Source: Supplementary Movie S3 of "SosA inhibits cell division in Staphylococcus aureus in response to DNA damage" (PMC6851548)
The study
SosA lies next to lexA and is switched on by the SOS response to DNA damage. The authors ask whether its product, a small predicted membrane protein of 77 amino acids, affects cell division, and which parts of it matter.

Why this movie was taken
It belongs to a series testing the C-terminal part of SosA by shortening it. SosAd10 lacks the last 10 amino acids and is expressed from a plasmid promoter induced by anhydrotetracycline (labelled ATc; 200 ng/ml in the pads), without a DNA-damaging drug. Four panels, all strain JE2: top, control plasmid pRAB12-lacZ; bottom, pRAB12-sosAd10; left, no inducer; right, with ATc. Phase contrast, no fluorescent marker; cells look dark. Grown on TSB-acrylamide pads at 37°C, one image every 4 min; printed clock (h:min) 00:00 to 05:56. The bar is unlabelled in the movie; the matching figure gives 2 µm.

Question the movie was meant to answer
Does inducing SosAd10 change the growth, size, shape or division of the cells, compared with the controls?

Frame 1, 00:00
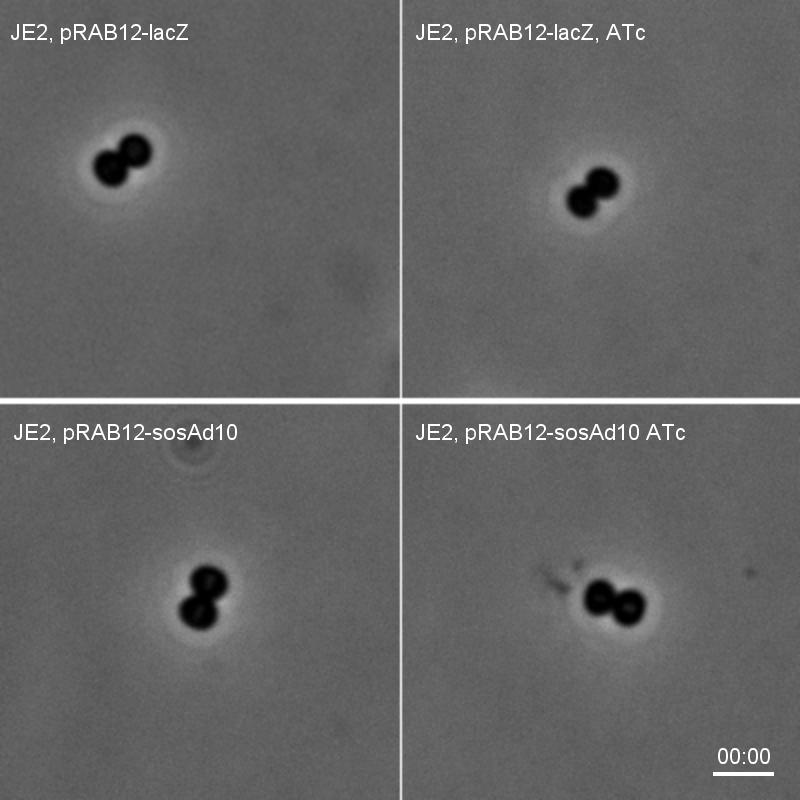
Each panel starts from one pair of *Staphylococcus aureus* cocci, probably sisters still joined. In this species, FtsZ organises a divisome at midcell, which builds a peptidoglycan cross-wall inward. Hydrolases then help split the outer wall, and the daughters snap apart within milliseconds while often staying attached at one side (PMC4999543). Successive division planes lie roughly at right angles, so healthy cocci form compact clusters.

When DNA is damaged, RecA filaments trigger LexA self-cleavage, which derepresses SOS genes including sosA. Many bacteria use such a response to delay division until the chromosome is repaired. Here ATc replaces the damage signal by inducing SosAd10 from the plasmid, so any effect of the truncated protein can be seen without a DNA-damaging drug. The lacZ panels control for inducer and plasmid expression, and the uninduced sosAd10 panel for carrying the construct.

For now the four populations are broadly comparable: every pair consists of near-round cells about 1.0–1.2 µm across, the lacZ pair on ATc being the smallest, with a clear constriction between partners. The sosAd10 pair on ATc is not visibly enlarged or misshapen, so SosAd10 has had no evident effect yet, probably because little has accumulated. Phase contrast shows cell outline and density, but cannot show whether a new septum has begun inside.

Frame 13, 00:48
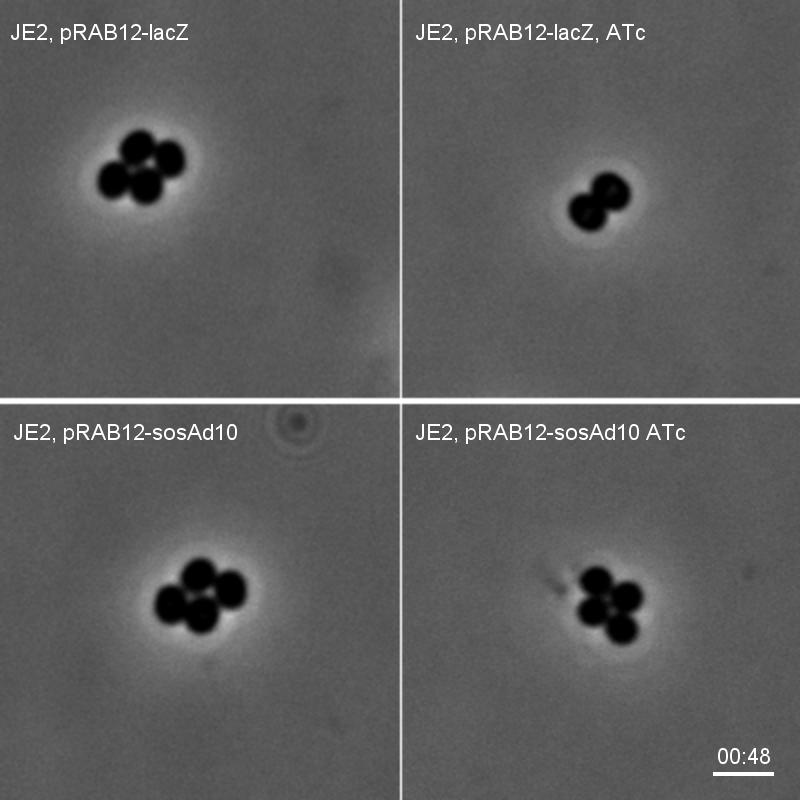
Three of the four pairs finish a division and become tetrads. Uninduced sosAd10 cells split first, one by 00:08 and the other by 00:16, and both induced sosAd10 cells split between 00:12 and 00:16. The uninduced lacZ cells follow one at a time, by 00:12 and 00:24. Splits this early mean the cells were already late in their cycle, probably with cross-walls well advanced. Daughters separate roughly across the old pair axis, as expected for alternating division planes.

The induced SosAd10 cells therefore could still complete and split a septum, probably one begun before much protein had built up, so this round hardly tests inhibition. Their daughters are round, about 1.05 µm across, and slightly smaller than the uninduced sosAd10 daughters of the same age (about 1.15 µm).

Growth already differs with inducer. From the outlines between 00:24 and 00:48, cell volume would double in about 60 minutes in induced sosAd10 and 70 in lacZ on ATc, against 42–50 in the two uninduced panels. ATc or those pads thus probably slow growth a little, whether or not SosAd10 is made. The lacZ pair on ATc has not divided but has lengthened to about 1.3 µm; it started small, so it was probably also earlier in its cycle.

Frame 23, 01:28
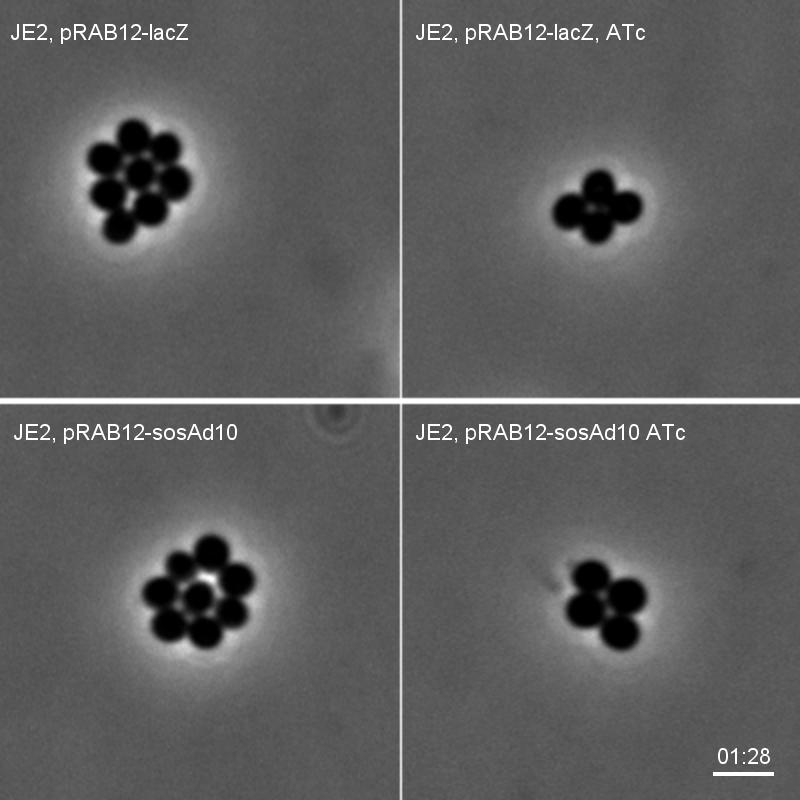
The induced SosAd10 cells are now growing without separating, while every control population completes a division. Uninduced sosAd10 cells go from four to eight by 01:00, and uninduced lacZ cells do so between 01:00 and 01:16, roughly 40–55 minutes after their previous splits. The four induced cells, which last split by 00:16, still number four after at least 72 minutes. They have grown from about 1.05 µm across to 1.25–1.35 µm long and stay nearly round, so envelope synthesis continues at much the same pace as before. That is only about the size at which uninduced sosAd10 cells divided, so they are not yet abnormally large, and part of the delay may be slower growth.

The lacZ pair on ATc finally divides, one cell by 01:04 and both by 01:12, so the inducer does not block division. Yet that pair took over an hour and reached a similar size first, so the SosAd10 delay is suggestive rather than decisive. If it persists, accumulated SosAd10 is probably hindering division; phase contrast cannot tell whether a septum fails to start, to close or to split.

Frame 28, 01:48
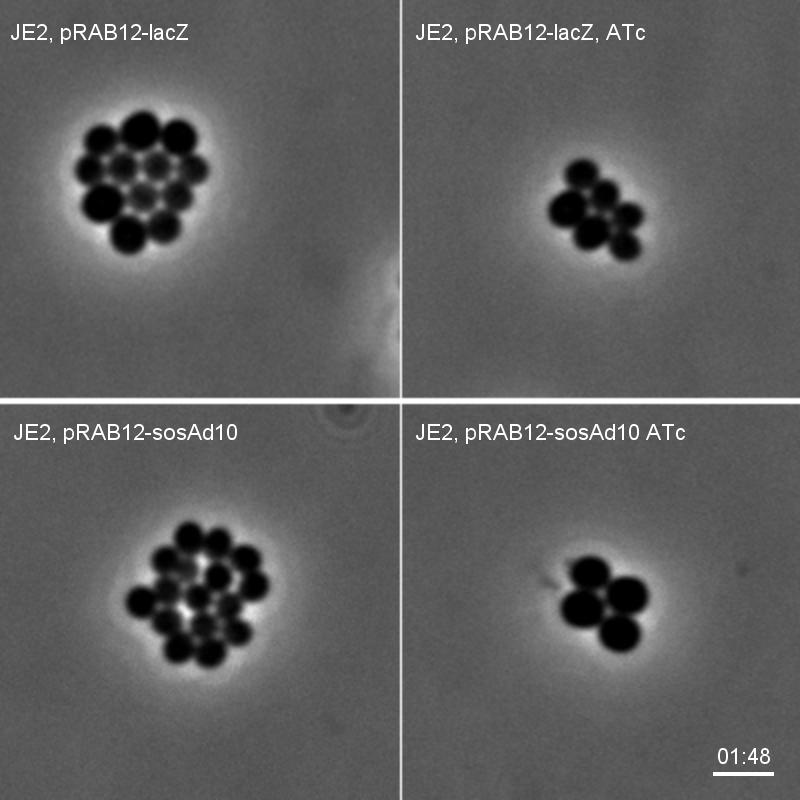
The SosAd10-expressing cells still do not separate, now at least 92 minutes after their last split, yet they keep enlarging to roughly 1.3–1.45 µm along their longest axis. Two or three have become slightly oval. Cocci normally lengthen a little before dividing (PMC4557339), so these cells may be reaching a late stage without completing it, though this is a guess. They overlap in size with the largest undivided lacZ cells, so the missing split is stronger evidence than size.

The controls continue cycling. Uninduced sosAd10 cells go from eight to sixteen, mostly between 01:36 and 01:44, and uninduced lacZ cells from eight to twelve, one split at a time as sisters drift out of step. With ATc, two of the four lacZ cells divide by 01:40, about 28 minutes after their own mother split. Cells whose growth the inducer may slow can therefore still divide promptly, which points to SosAd10 blocking a late step or initiation; the outlines cannot say which.

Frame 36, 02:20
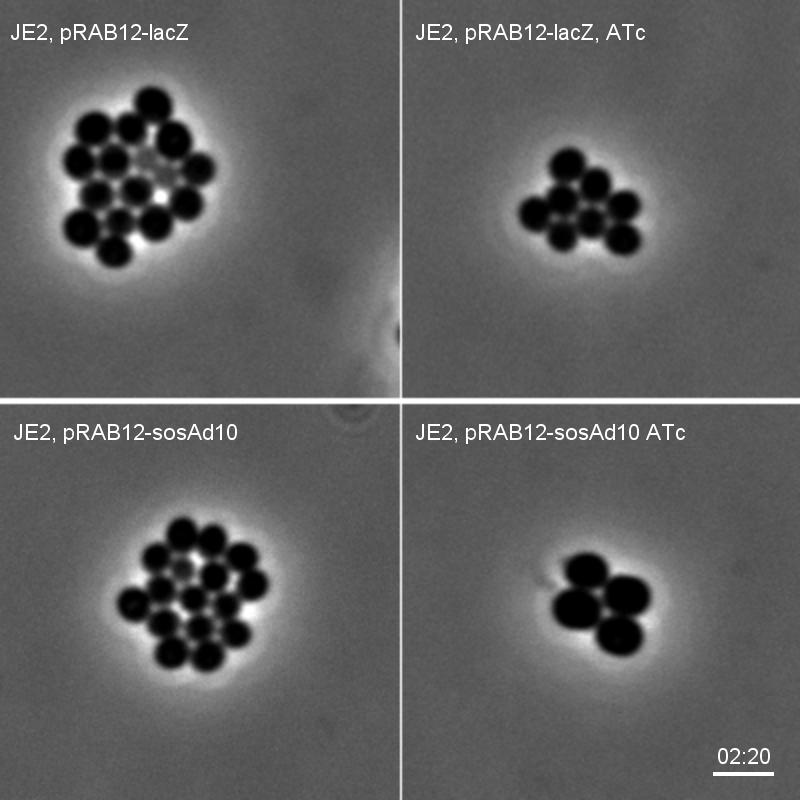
The SosAd10-expressing cells keep building envelope without dividing, and their size now sets them apart from the controls. All four are still single at least 124 minutes after their last split. They have grown to about 1.4–1.6 µm along the long axis and 1.15–1.35 µm across; even the smallest now has a larger outline than the largest control cells (about 1.3 × 1.1 µm), so the size overlap I noted earlier has gone. If they are ellipsoids, the largest have more than doubled in volume since birth, so they have probably passed normal division size. They are smooth ovals without visible constriction or lysis. In other work, *S. aureus* depleted of FtsZ swells into spheres, so the oval shape may hint at some midcell synthesis, but septa are not visible here.

The lacZ cells on ATc complete their round, six to eight by 02:00, further evidence that inducer alone is not responsible. Uninduced lacZ reaches sixteen, the latest pair pale, probably tilted out of focus. Uninduced sosAd10 stays at sixteen, growing between rounds.

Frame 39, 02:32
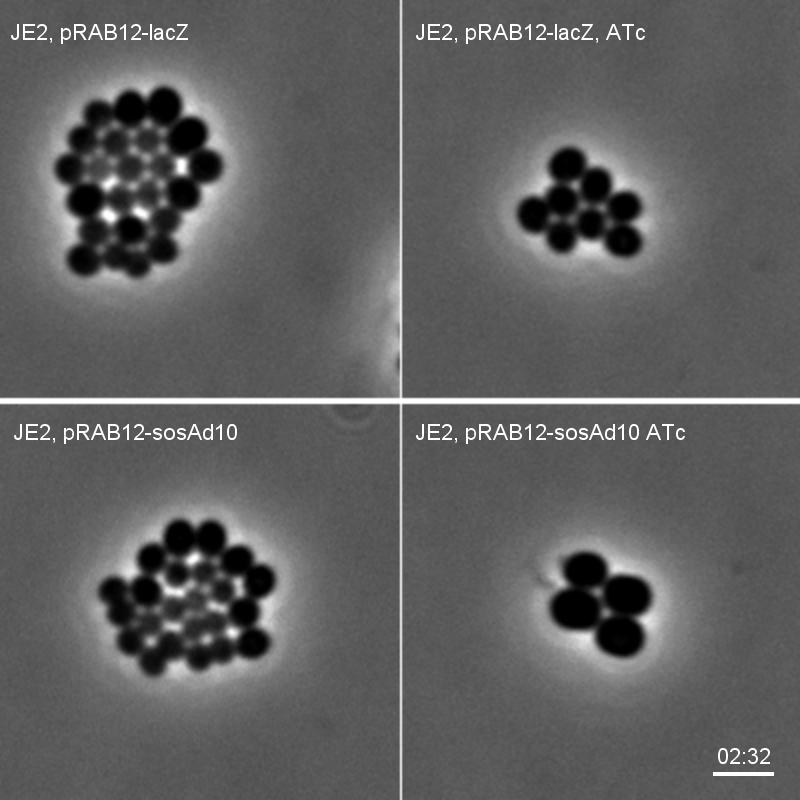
The SosAd10-expressing cells miss yet another round of division as the uninduced controls enter it. All four remain single at least 136 minutes after their last split, with smooth oval outlines up to about 1.65 µm long. They neither constrict nor lyse, and they are still growing: their outline area rises by nearly 5% in these 12 minutes. Envelope synthesis therefore continues while division fails, though whether septa are forming inside cannot be seen.

The uninduced sosAd10 population goes from 16 to about 23 cells and uninduced lacZ likewise, through scattered individual splits. Carrying the sosA construct therefore does not prevent cycling; the arrest depends on induction. In the lacZ cluster, dark cells become pale as they divide, so paleness probably reflects small, thin newborns and their neighbours' halos more than the tilting I suggested earlier.

The eight lacZ cells on ATc do not divide and barely grow, by less than 2%, and some have waited over 50 minutes since their last split. A mild inducer effect therefore remains likely, but these cells are not swollen like those making SosAd10, which currently grow faster than they do.

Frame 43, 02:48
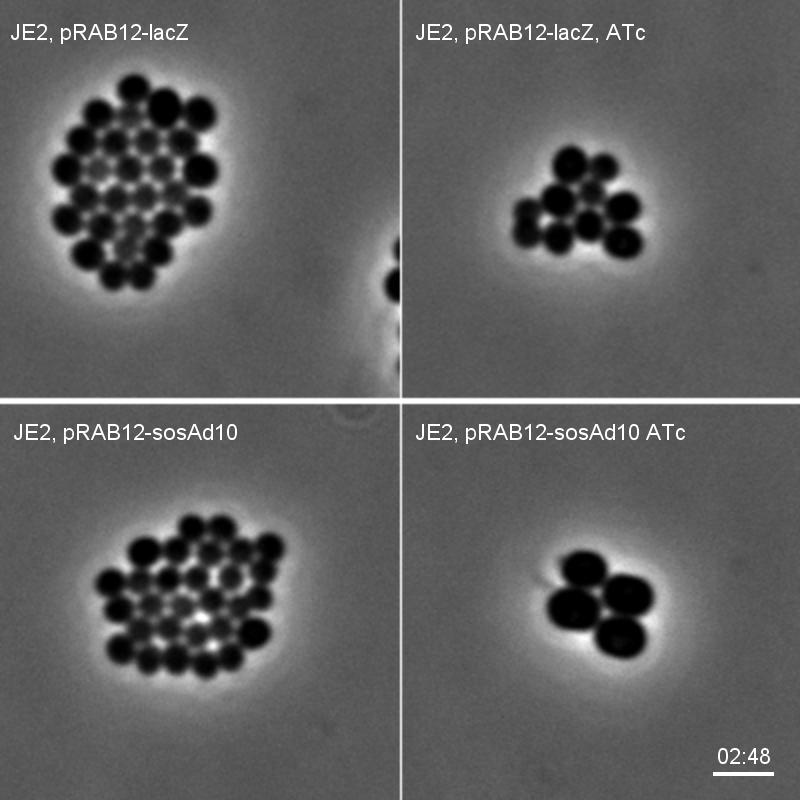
The induced SosAd10 cells remain blocked in division but not broken. All four are still single at least 152 minutes after their last split, smooth and oval, without constriction or lysis. The largest is now about 1.75 µm long, and the four outlines together have gained another 6–7% in area in 16 minutes, the same pace as in the previous interval though slower than in the first hour and a half. An intact, enlarging wall fits a specific division defect better than general envelope damage, but the missing step remains hidden.

The most useful control is lacZ on ATc. Two of its eight cells split between 02:44 and 02:48, giving ten, with small daughters lying beside each other. Their wait of at least 48 minutes still allows mild inducer slowing, but shows that these cells were delayed, not arrested. Meanwhile the uninduced sosAd10 cells reach about 29 and uninduced lacZ about 28, nearing the end of this round through staggered splits. With one founding pair per condition, the clearest contrast is repeated division versus none.

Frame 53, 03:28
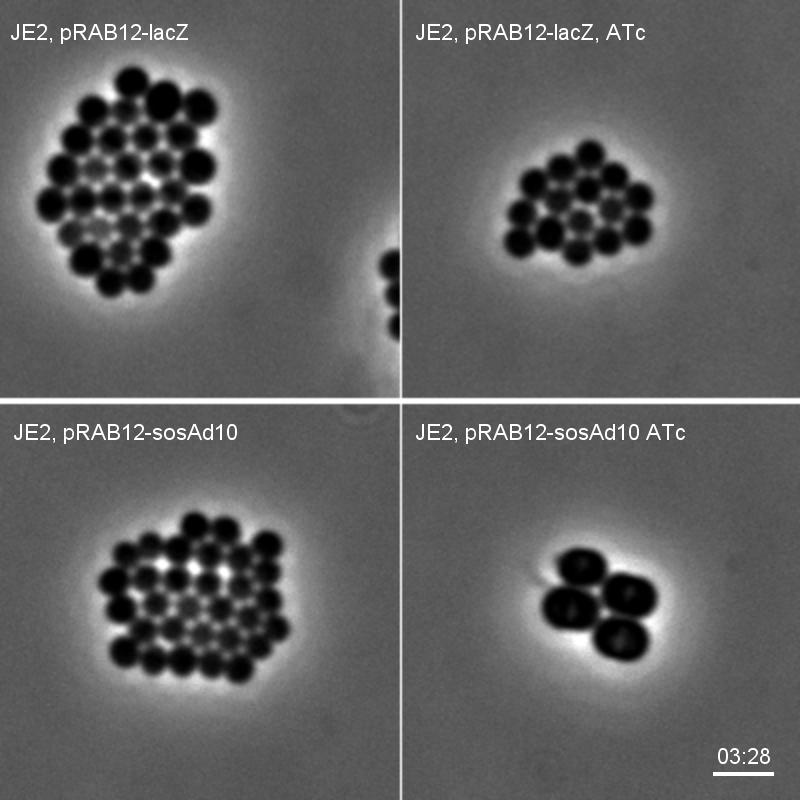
The SosAd10-expressing cells are still not separating, at least 192 minutes after their last split. All four remain single, smooth and oval; three have reached about 1.8–1.85 µm long and the smallest about 1.55 µm, so the envelope keeps expanding, but at roughly half its earlier pace. Their centres now look paler, in one cell as a short band across the long axis. This could mean diluted cytoplasm or altered internal organisation, but thicker cells can also lighten centrally in phase contrast, so it does not show a septum or DNA.

The lacZ cells on ATc nearly finish their round, from ten to fifteen by 03:16, with only one of the earlier eight undivided. ATc therefore does not prevent repeated division.

The uninduced controls have slowed, however: lacZ goes only from about 28 to 29 cells and sosAd10 from about 29 to 31, with little enlargement. Local nutrient or oxygen limitation is possible. The slowing of the induced cells' growth thus cannot be attributed to SosAd10 alone, although their earlier missed rounds still can, most plausibly.

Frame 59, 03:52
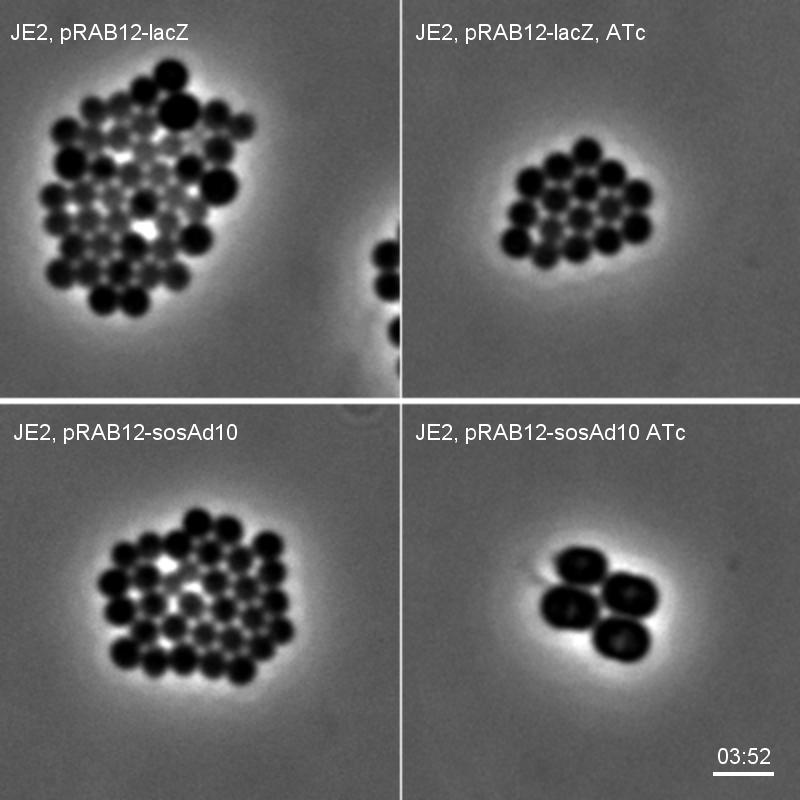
The uninduced lacZ cells begin another round of division, rising from 29 to just over 40 through scattered splits that start at the cluster edge by 03:32. Each parent resolves into two daughters within one or two 4-minute frames, consistent with rapid separation after a hidden cross-wall is complete, and the newborns push neighbours apart and open gaps. They are small and pale beside dark undivided cells, supporting thin newborns as the reason for paleness. The pause I linked to possible nutrient or oxygen limitation was therefore, for lacZ, probably mostly a gap between rounds.

The other controls only finish their previous round: uninduced sosAd10 goes from 31 to 32 by 03:40, and lacZ on ATc from 15 to 16 by 03:52. Neither enlarges much, so slower growth there remains unexplained.

The four SosAd10-expressing cells neither separate nor lyse, now at least 216 minutes after their last split. They stay near 1.9 µm at most, with little measurable growth, so their division arrest persists while expansion has nearly stalled.

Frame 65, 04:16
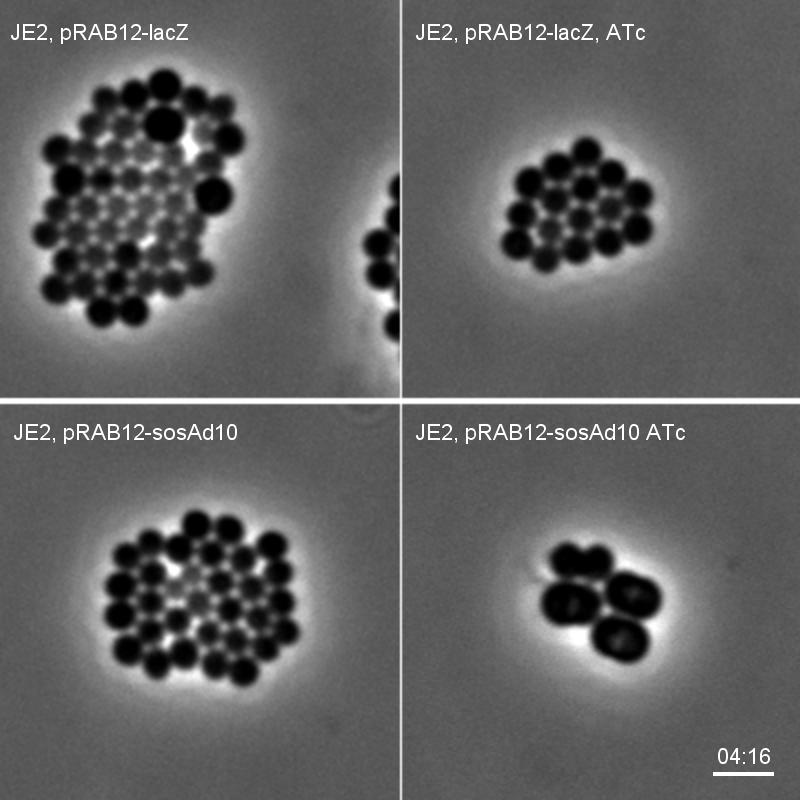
One SosAd10-expressing cell finally divides, about four hours after its last split. It first lengthens from about 1.6 to 1.75 µm between 03:52 and 04:12, while its neighbours gain only about 0.05 µm, and its free side flattens very slightly at midcell. By 04:16 a deep cleft opens there, and the cell is two cocci, each about 1.1 µm across, separated across the parent's long axis but still joined on the opposite side. In other work, *S. aureus* lengthens and enlarges fastest once its septum is complete (PMC4557339), then snaps open around a hinge (PMC4999543). A cross-wall had therefore probably been built out of sight before the outer wall gave way. My "arrest" was too absolute: for this cell it was a very long delay. The result favours slow septum completion or splitting over a permanent failure to start one, but a septum could equally have begun late, perhaps as SosAd10 or inducer declined. The other three stay single, up to nearly 2 µm long, with almost no further growth.

Uninduced lacZ cells continue their round, from just over 40 to the high forties. The 32 uninduced sosAd10 and 16 lacZ cells on ATc neither divide nor visibly enlarge, so their pause is independent of SosAd10 induction, and its cause remains unclear.

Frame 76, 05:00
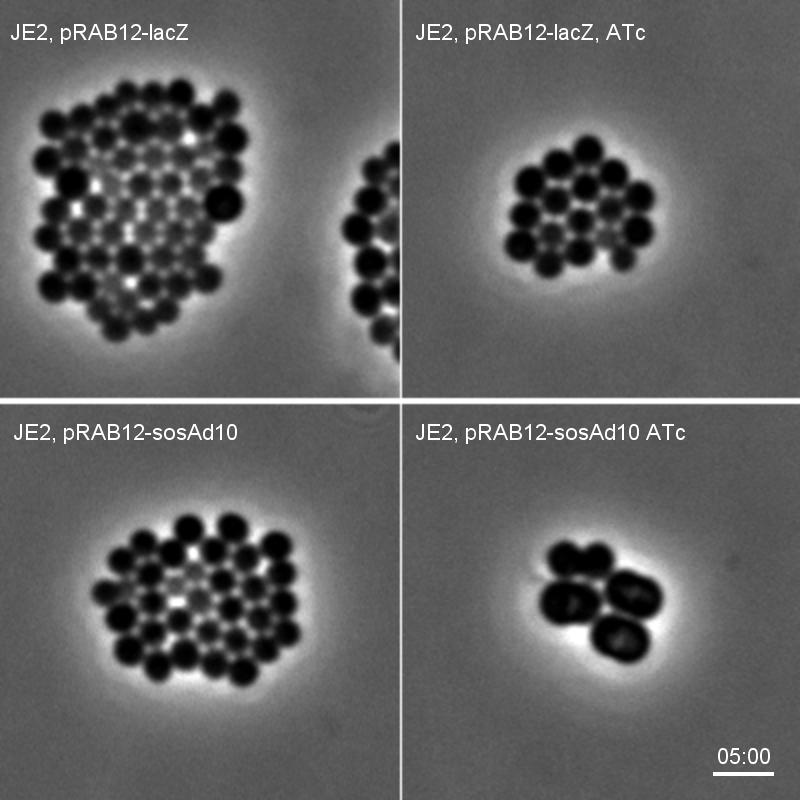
The SosAd10-expressing cells show no general release from the division block. The late splitter remains a joined pair of cocci whose cleft opens slightly further, while its three neighbours stay single ovals just under 2 µm long, at least 284 minutes after their last split and with very little growth. Their outlines are no longer quite smooth: the free side of at least one has become faintly concave near midcell, at the limit of what phase contrast resolves. This may reflect a division site that is marked or partly built but unsplit, or simply contact with neighbours. The 04:16 split therefore looks like one cell's delayed separation, and does not support a shared loss of SosAd10 activity.

The controls show that slow cells can still divide: one lacZ cell on ATc splits by 04:52 (16 to 17), and one uninduced sosAd10 cell does so by 05:00 (32 to 33). Uninduced lacZ goes from about 47 to 52, including two large, dark late dividers. Because this largest cluster, with a growing neighbour, divides most, crowding within each cluster is a poor explanation for the slowdown I noted earlier; differences between pads are possible. With the controls this slow, the SosAd10 pair's 44 minutes without division says little, and the missed early rounds remain the stronger evidence.

